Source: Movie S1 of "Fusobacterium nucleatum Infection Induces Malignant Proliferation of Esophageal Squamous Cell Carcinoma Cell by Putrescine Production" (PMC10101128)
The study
The authors ask whether and how the anaerobic bacterium Fusobacterium nucleatum (Fn) affects human esophageal squamous cell carcinoma, using patient samples and cultures of the carcinoma cell line KYSE70 with or without added bacteria.

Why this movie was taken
It is the uninfected control of a live-imaging pair; its partner, Movie S2, shows KYSE70 cells with Fn added. The file caption does not name the condition; it is assigned from the file order and the supplement's movie list. 2 × 10^5 KYSE70 cells were seeded in 6-well plates 24 h beforehand and photographed on a BioTek Cytation 1. Single panel, greyscale, apparently transmitted light; no fluorescent marker is described. The printed clock (apparently h:min:s) runs from 0:00:00 to 57:01:04; with 84 frames that is about 41 min per frame if evenly spaced. Scale bar 200 µm.

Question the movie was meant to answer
How do KYSE70 cells without added bacteria behave, and how does their number change, over about 57 h, as a baseline for comparison with the Fn culture?

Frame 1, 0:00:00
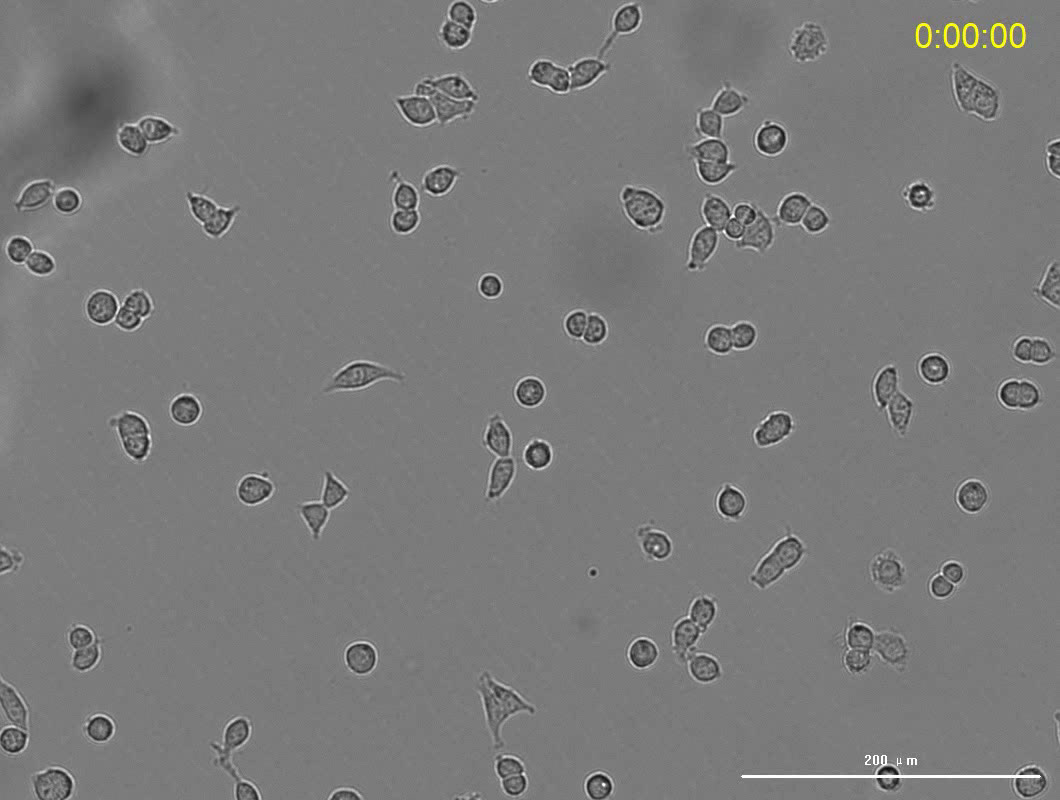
KYSE70 cells are squamous carcinoma cells that grow attached to the dish. They normally grip it through integrin adhesions, flatten by pushing out actin-driven protrusions, stick to neighbours through cadherin junctions, and round up briefly to divide before spreading again. Because no bacteria have been added, this culture should reveal the cells' own balance of proliferation, death and movement, the baseline for judging any effect of Fn.

About 24 h after seeding, the population is sparse and only partly spread. Roughly a hundred cells share the field, close to what even seeding would give with at most modest growth, so most have open substrate around them. Many are still compact and round, about 20 µm across with sharp, refractile edges, while a minority have flattened into polygons or spindles with pointed processes, showing that they have gained traction. Many sit in pairs or short chains with flattened contacts; these could be recent daughters, cells that met, or clumps left from seeding. A few have knobbly or fringed margins, which could mean ruffling or blebbing.

Not all the round cells can be mitotic, as there are too many; most are probably weakly spread, and some may be dying. Later frames must separate these possibilities.

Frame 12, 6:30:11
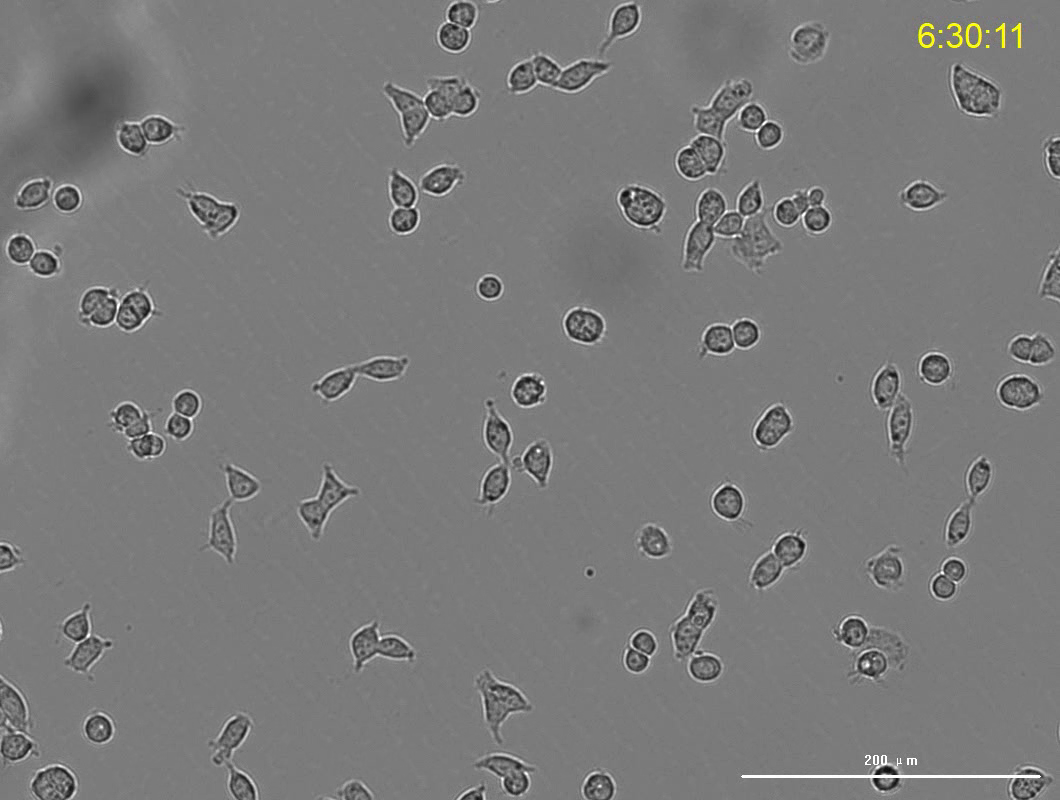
The KYSE70 population is cycling actively without bacteria, and several divisions are now caught directly. The lone spindle cell has rounded by 1 h, split by 2 h and respread by 3 h, ending as two tapered daughters joined by a thin process. Rounding probably reflects loosened adhesions and a stiffened actomyosin cortex, which make room for the spindle. At least four originally single round cells also become pairs within 1-2 h, and two more do so between 4 and 5.5 h, so some starting round cells were indeed mitotic or about to be.

Division does not always seem to finish. One doublet merges by 2 h into a single large cell that persists, and one round cell becomes two-lobed at 1 h but single again at 2 h. Furrow regression, giving binucleate cells, is likely; fusion or overlap is possible without a nuclear marker.

Other round cells flatten without dividing, while some stay round throughout, so they are not simply in mitosis. No clear lysis is visible.

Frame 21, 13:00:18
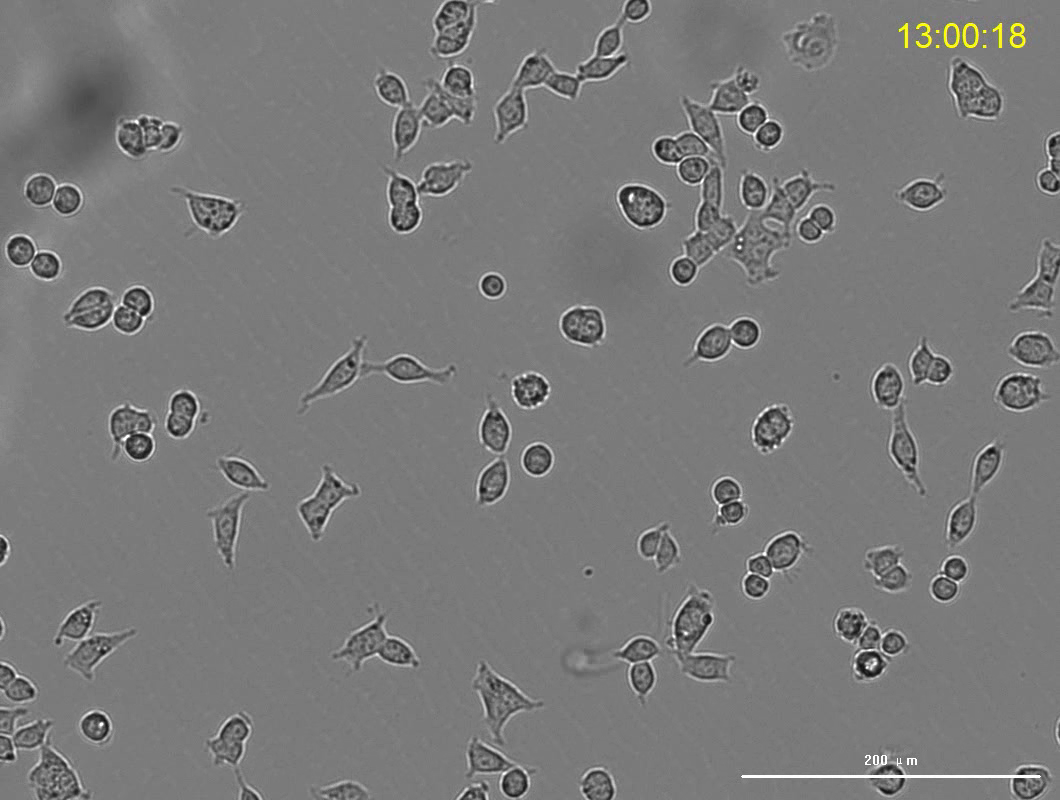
The uninfected population keeps dividing at different times, and blebbing here accompanies division rather than death. One round cell stays smooth until 7.5 h, throws out a cluster of blebs by 9 h, and is two daughters by 10 h. A round cell beside the large flat cell follows the same course between 11 and 13 h. Such blebs probably form when actomyosin contraction during furrowing raises pressure and the cortex gives way at the poles. At least three other round cells also split, and a thinly spread cell between two rounded neighbours is apparently replaced by two small round cells by 13 h.

The first pair looks almost like one cell at 11.5 h but is two again at 13 h, so brief merging can be close contact, which weakens my earlier furrow-regression reading for the transient case.

Some large cells stay undivided, two of them now knobbly, and one small round cell stays inert. Tapered daughters elongate and crawl apart, while many pairs stay attached. No clear lysis is visible.

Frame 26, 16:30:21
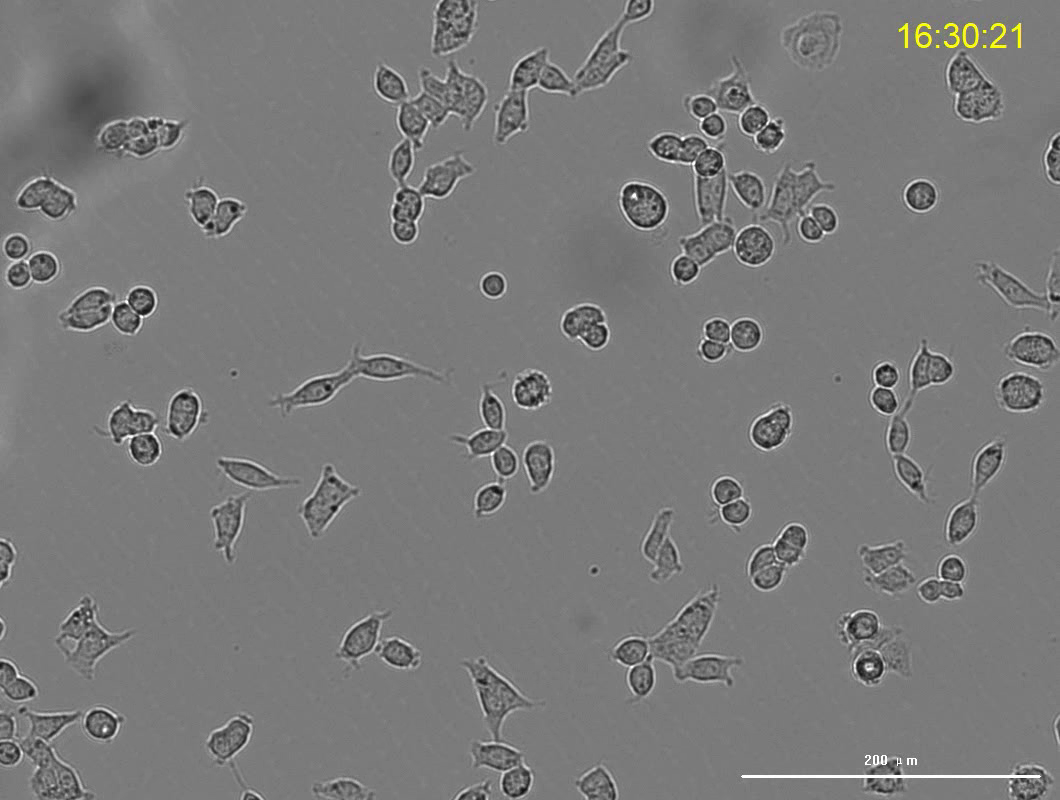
Proliferation continues without bacteria, and even large or well-spread cells enter division. Two adjoining spindle cells round and split within about an hour of each other, giving four cells by 15 h that start tapering again by 16 h. Such near-synchrony suggests they are sisters with similar cycle lengths, though their birth was not followed here. At least three other spread cells also yield pairs. The large flat cell detaches its margins between 15 and 16 h and becomes a sphere, probably entering mitosis; it has not yet divided.

Errors appear too. A small round cell becomes lobed at 13.5 h but is one elongated cell by 14.5 h and stays single, strengthening the case for furrow regression. A large, previously undivided cell forms two lobes, then three, before two seem to rejoin. This suggests a multipolar division with incomplete cytokinesis, perhaps from extra centrosomes, although close contact could hide a boundary.

The small inert cell is unchanged, and no clear lysis is visible.

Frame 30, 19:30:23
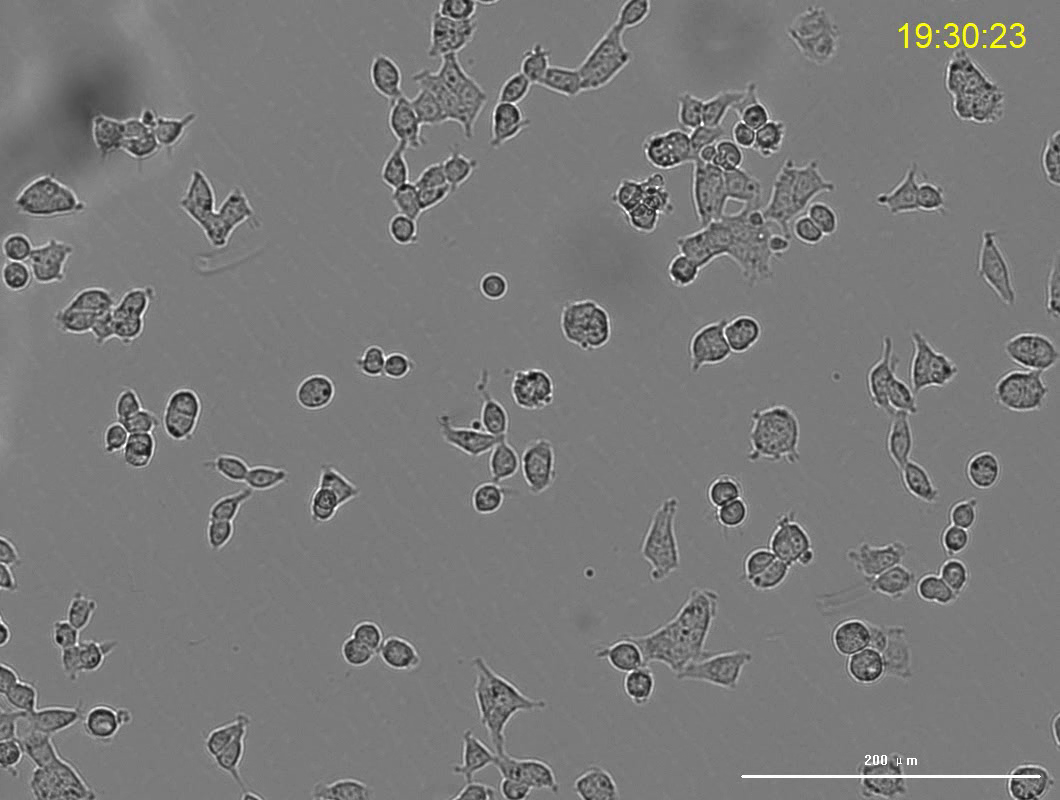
Uninfected KYSE70 cells born early in the movie are now dividing again, and sisters tend to do it together. Two spindles born from one round cell by 0.5 h become four cells by 18 h and taper by 18.5 h, a cycle of about 17.5 h. The sisters born near 1.5 h from the lone spindle are still spread and joined by a thin process at 18.5 h; by 19.5 h one is a rounded pair and the other a sphere, about 18 h after birth. In another pair born by 0.5 h, one cell has split by 19.5 h while its sister has only just rounded. A fourth pair is further out of step, one splitting by 19.5 h while the other stays elongated.

The largest cells divide less cleanly. One big cell keeps an uneven, ovoid outline until 17 h, is a true sphere only at 18-18.5 h, and is a blebbing cluster of several lobes by 19.5 h. This fits a multipolar division without a long mitotic delay, but apoptotic fragmentation remains possible. Another large sphere splits with vigorous blebbing by 17 h and respreads within an hour into a thin sheet against its neighbours, leaving small round bodies.

The earlier three-lobed cell now looks like one body, and a two-lobed cell flattens into one broad cell; both favour furrow regression. The small inert cell is unchanged.

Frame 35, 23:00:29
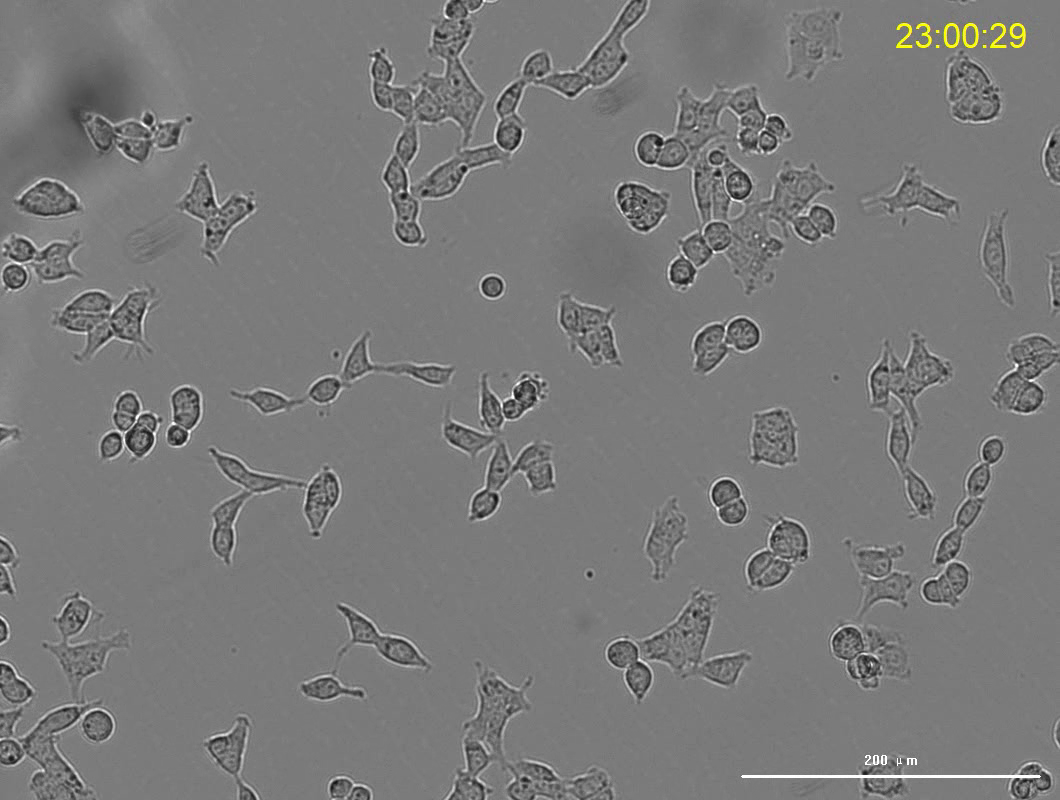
The uninfected KYSE70 population is still dividing and re-establishing adhesion. The sphere whose sister had already divided splits by 20 h, and the four offspring soon spread into a chain of spindles, so the two divided within about an hour of each other. The late sister of another early-born pair also splits by 20 h, and a cell in the branching chain rounds, divides and respreads between 20 and 21.5 h.

The multilobed cluster loses its blebs by 20.5 h and becomes one compact body with internal boundaries, which argues against apoptotic fragmentation; its daughters probably stayed pressed together or failed to separate. A "large undivided" knobbly cell flattens by 21.5 h into a patch with several internal borders. I may therefore have miscounted it earlier: it could have been a tight cadherin-bound clump.

Another long-rounded blebbing cell yields two bodies by 21.5 h and three by 22 h, then one blebs vigorously, suggesting abnormal division or early death. A large sphere beside the thin sheet splits into two bodies by 20.5 h, so the small cell now there owes its size to division; its dark, vacuolated look could still mean that this daughter is failing. The small inert cell turns knobbly at 20 h and smooth again by 20.5 h, so its cortex is active and it is alive.

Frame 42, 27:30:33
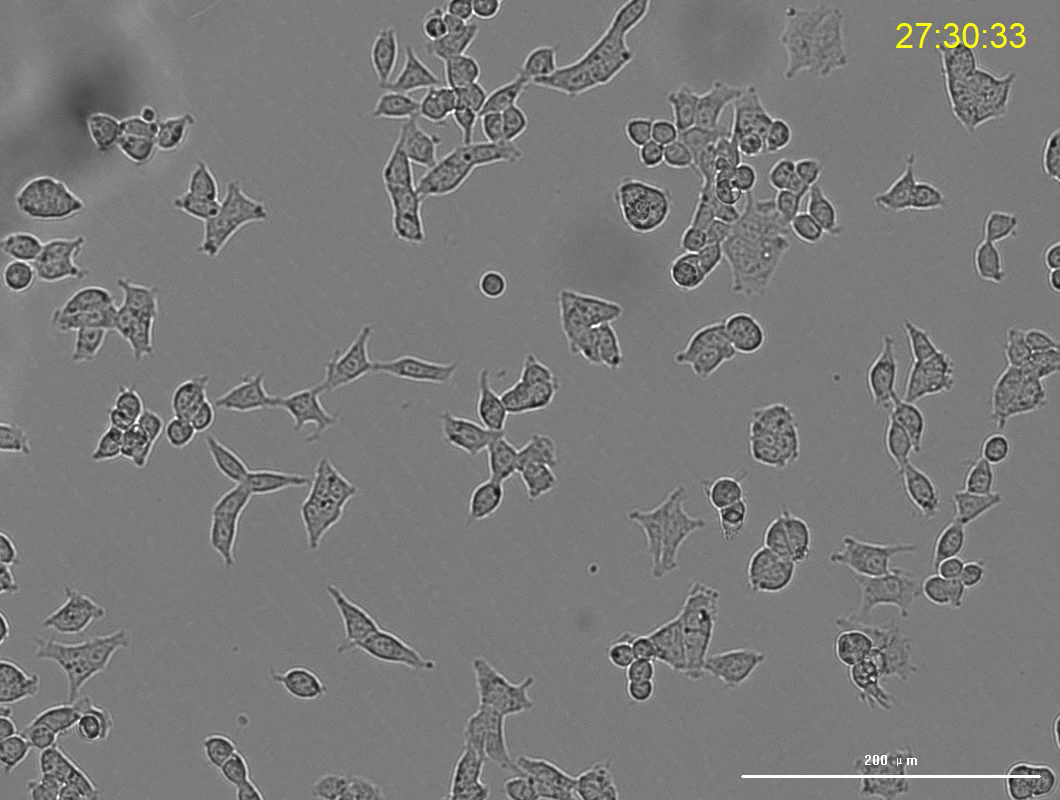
Uninfected KYSE70 cells keep cycling, with neighbours again dividing close together. Elongated cells beside the large thin cell round by 23.5 h, form a cluster of smaller bodies by 24 h and lengthen into a chain by 25.5 h. A nearby pair of round cells becomes four by 26.5 h, one dividing before the other. An isolated spindle rounds by 25.5 h, splits by 26.5 h and is two tapered daughters by 27 h. This rapid return of shape fits rebuilt integrin adhesions, and the extra cells make local clusters denser.

The vigorously blebbing cell loses its blebs by 23.5 h and later flattens with its neighbour, so my suggestion of early death was probably wrong. Another spindle rounds around 26.5 h but is still one oval cell at 27.5 h, so rounding alone does not prove division. The granular cell beside the thin sheet now bears finger-like projections; dying blebs or renewed spreading are both possible. The small inert cell bulges once more at 25 h and is smooth by 25.5 h, alive but unattached or nearly so.

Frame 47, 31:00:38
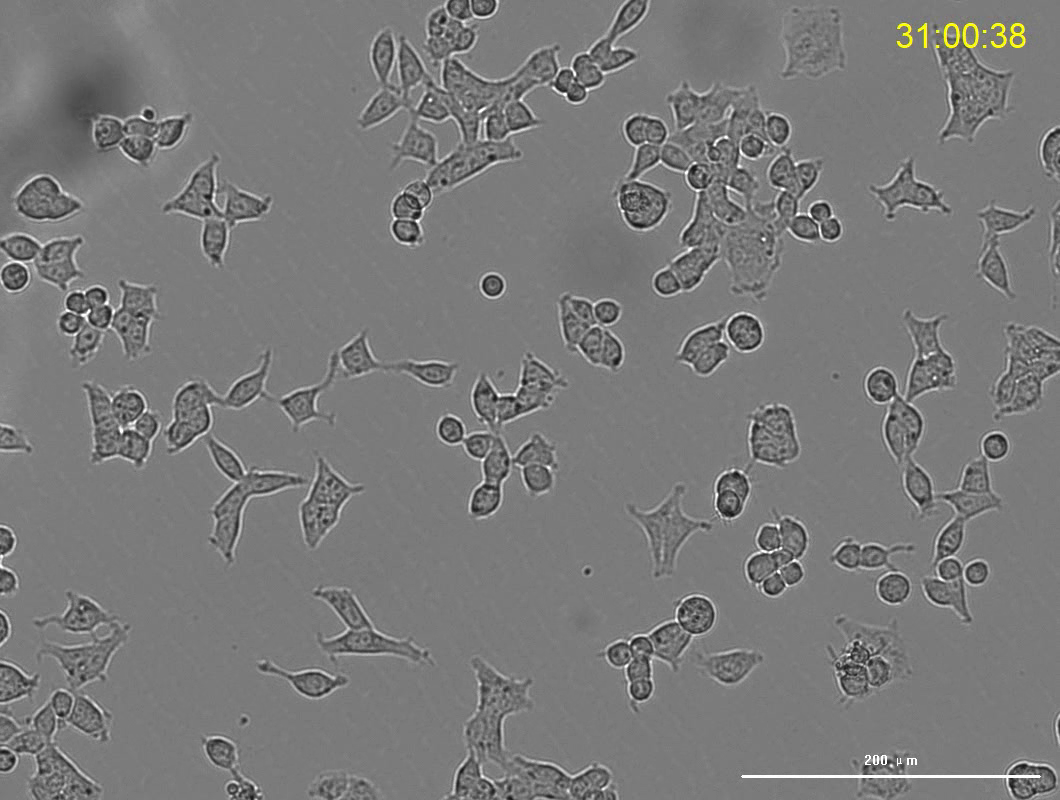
Without bacteria, KYSE70 cells still divide in local bursts, with uneven mitotic timing. A spread cell beside the thin flattened cells rounds by 29 h, splits by 30 h and forms two tapered daughters by 31 h; its neighbour rounds only then, so contact does not enforce synchrony. Elsewhere, two large rounded bodies, one already two-lobed, become about six smaller ones between 30.5 and 31 h. Near-synchronous divisions, perhaps including a multipolar one, could explain this. Several other spread cells also yield round daughters.

One cell of a broad, flat patch rounds by 28.5 h but remains an undivided sphere at 31 h, its neighbour still spread. This slow progress could be mitotic delay, perhaps through the spindle checkpoint. The oval cell left unresolved at 27.5 h instead respreads as one spindle. It was born only about 7 h before it rounded, in the division seen at 19.5 h, so transient retraction is likelier than mitotic slippage.

Beside the thin sheet, the large sphere that adjoined the granular cell breaks up by 28.5 h, and the two give a cluster of about four rounded bodies by 30 h and a speckled, blebbing one by 31 h. Division of the sphere is likely; death of some bodies remains possible. The small inert cell is unchanged.

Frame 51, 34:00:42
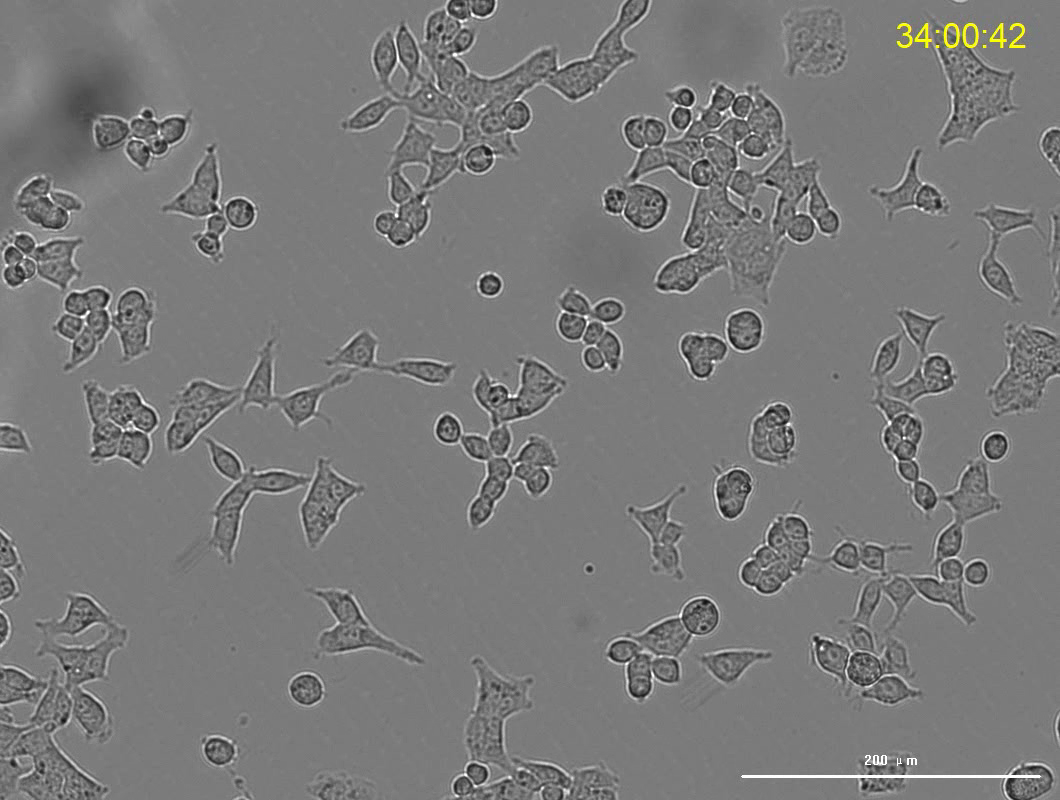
The uninfected culture keeps proliferating, and vigorous blebbing again resolves into live daughters. The speckled cluster beside the thin sheet is a sphere flanked by two spreading cells by 32 h, so most of it was not dying; its fragments look more like an irregular, possibly multipolar, division. The thin sheet itself seems to contract and give two smaller, spread cells between 32.5 and 34 h.

The star-shaped flat cell separates by 32.5 h into a spindle and a round cell, and the round one splits by 33.5 h. The two are the sisters born at 11.5 h, whose outlines had merged as they flattened side by side, so this cycle took about 22 h. The sphere near the two tapered daughters splits by 32 h and its offspring are spreading by 32.5 h, showing fast re-adhesion. Several members of the right-hand chain round and divide within about two hours.

The compact body left by the multilobed division at 19.5 h shows a round inner body that reaches its margin by 32.5 h; by 34 h a small, dark, blebbing sphere sits outside. A daughter lying in or on the larger cell may have come free; mitotic cell-in-cell capture is known in other cancer lines (PMC5505699).

A large sphere against its spread neighbour remains undivided, and the small inert cell is unchanged.

